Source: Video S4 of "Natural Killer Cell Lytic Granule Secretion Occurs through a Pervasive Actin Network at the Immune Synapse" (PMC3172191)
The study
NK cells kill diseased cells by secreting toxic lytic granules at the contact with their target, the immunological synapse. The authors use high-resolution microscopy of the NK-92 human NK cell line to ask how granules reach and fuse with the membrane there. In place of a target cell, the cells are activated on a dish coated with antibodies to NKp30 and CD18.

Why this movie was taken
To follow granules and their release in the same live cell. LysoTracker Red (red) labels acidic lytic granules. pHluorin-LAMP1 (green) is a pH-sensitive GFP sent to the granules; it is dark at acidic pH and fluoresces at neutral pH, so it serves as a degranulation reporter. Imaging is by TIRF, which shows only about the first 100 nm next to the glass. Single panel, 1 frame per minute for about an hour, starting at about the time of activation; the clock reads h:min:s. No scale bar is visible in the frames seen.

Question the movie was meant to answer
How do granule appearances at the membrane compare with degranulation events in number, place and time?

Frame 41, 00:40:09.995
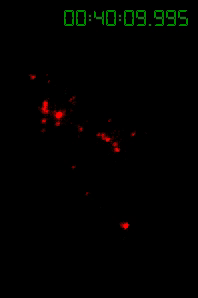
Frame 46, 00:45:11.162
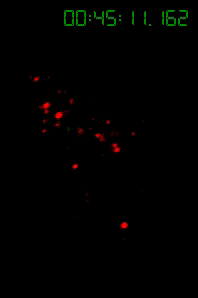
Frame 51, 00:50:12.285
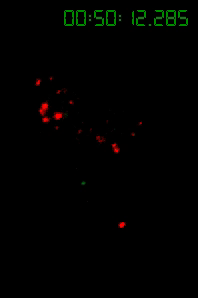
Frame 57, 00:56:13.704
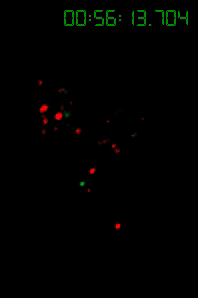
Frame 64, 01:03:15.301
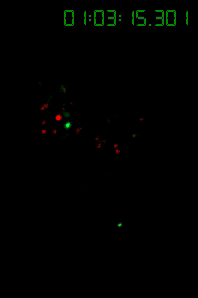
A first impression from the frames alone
PHluorin-LAMP1 rises twice at one fixed point, returning to a similar dim remnant between and after the pulses. Seen: the 50 min spot fades almost fully by 55, rises at 56, is brighter still at 57, then is dim again at 59 and lost by 60. Its centre stays within a fraction of its own width throughout, and the second rise spans two frames and exceeds the first. Inference: either a second granule fuses at exactly the same point, or one retained granule reopens its pore with fuller neutralisation. The exact position and the weak signal linking the pulses make a retained, flickering compartment more plausible than my note allowed. If so, release events are overcounted.

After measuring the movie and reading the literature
One killer-cell release spot lights up twice
At one site in one natural killer cell, a release spot lit up, nearly vanished and lit up more brightly six minutes later at almost the same place, but one frame per minute cannot tell one reopening granule from two granules sharing a gap.

Two things cannot be settled first: whether one granule or two produced the pulses, and whether any cargo left twice. That needs a pH-insensitive tag, a re-acidification test and faster imaging, none available here.

Natural killer cells carry acidic lytic granules whose pHluorin-LAMP1 turns green in neutral surroundings. At 1 site in 1 cell, of 12 plotted green sites, green rises, nearly disappears and returns strongly. Box-summed green goes from 1 at frame 50 to 1371 at frame 52, 118 at frame 56, 3763 at frame 58 and 20 at frame 61. Nothing saturates, the site does not follow four other green sites or total red, and drift in the upper cell is sub-pixel.

The centre is not identical: it moves ~1.3 pixels, about 0.19 um by the Fig S6 scale bars, less than a mean granule diameter. Other sites wander as much over six frames, so position cannot decide. No red granule is seen on the point before the second pulse, but none is seen before the first. At one frame per minute a granule could arrive and fuse unseen. A red granule lies 9-10 pixels away at frames 54, 57 and 59.

I lean, at about 40%, to a retained compartment neutralised twice. A second granule using the same gap is nearly as likely (35%), helped by a second pulse 2.7 times larger. Vertical movement of a neutral remnant (20%) gains some support because weaker late sites also dip and rebrighten, though those are faint or overlap red.

The pattern did not recur in the two other reporter movies opened. S3 shows one rise and decay; S5 shows a dim ramp followed by a jump, without collapse and return. One is a tiny crop and the other lasts seven minutes, so this is weak absence.

The source paper's Fig S6 shows this very cell. Its counting image merges all frames, and the site is one green spot there. It was therefore probably counted once. The first reader's claim of overcounting is not supported; two granules would be undercounted.

The idea is not new. Reviews describe incomplete fusion of NK granules, citing Liu 2011, which I could not open. In neurons, vesicles were shown to close, re-acidify and release again at one place. What remains new is a single, minute-scale example in an NK cell, with its cause unresolved.

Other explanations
(1) Second granule released through the same small gap, about 35%. FOR: larger second pulse; 1.3 px offset; a red granule 9-10 px away at frames 54, 57 and 59; release occurs in actin hypodensities, which could favour re-use. AGAINST: no red seen on the spot, but this is weak because pulse 1 also lacked a red precursor; the red granule was never tracked to the point and is still 9 px away at frame 59.
(2) One already-neutral remnant moving within the ~100 nm TIRF field, about 20%. FOR: weaker late sites also dip and rebrighten, e.g. (133,134) and (104,50), and (114,67) goes 1054, 609, 158, 499, 1641 over frames 49-53 after red subtraction. AGAINST: the 32x swing is large; those sites are faint or overlap red, and subtracting 60% of red can create dips.
(3) Already neutral carrier or surface re-clustering, about 5%. FOR: no LysoTracker precursor. AGAINST: compact spot, abrupt rise.
(4) Noise, saturation, global drift or global flicker: rejected for this site.

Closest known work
Nearest opened: PMC4217495 (passages). Neuronal pHluorin-tagged receptor vesicles stay at the membrane, close, re-acidify and reopen; 12-19% of persistent events are followed by a second at the same place against a ~2% random estimate. Same: pH reporter in TIRF, two pulses at one spot, residual signal between. Differs: neurons, seconds not minutes, and mechanism tested with bafilomycin and an mCherry tag.
PMC3494098 (opened): citing Liu 2011, NK granules form full or transient, incomplete pores with minimal content release. PMC3831147 (opened): complete and incomplete fusion in NK cells. Liu 2011 (PMC3257049) itself could not be opened, so whether it shows repeated pulses is unchecked.
PMC9088006 (opened): kiss-and-run regulation unclear in NK cells. PMC5835143 (opened): same reporter and line, scores degranulation by pHluorin variation along a track; no repeated pulse in passages retrieved. PMC8330931 and PMC4546685: opened, none in passages searched.
Left as new: only a single minute-scale example of two pulses at one site in an NK cell, cause unresolved.

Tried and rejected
Global flicker: this site correlates at most +0.12 with four green sites and -0.46 with total red; but one weak site (104,62) does follow total red (+0.79) and (114,67) does weakly (+0.26), so shared changes affect some sites. Saturation: none. Drift: sub-pixel in the upper cell, but local motion below is not excluded.
Centroid as a one-versus-two test: fails, since other sites wander as much. Red precursor as a test: fails, since pulse 1 also lacked one, although (184,126) and (225,118) show red before green, so precursors are detectable.
Candidate repeats not accepted: (125,67), where the frame 45 and frame 62 centres are ~3 px apart; (90,65), where the late return is ~2.5 px away and faint; (114,67), (133,134) and (104,50), where signals are faint or overlap red. In S5 a one-frame flash at (155,168), frame 5, had no visible spot before it.

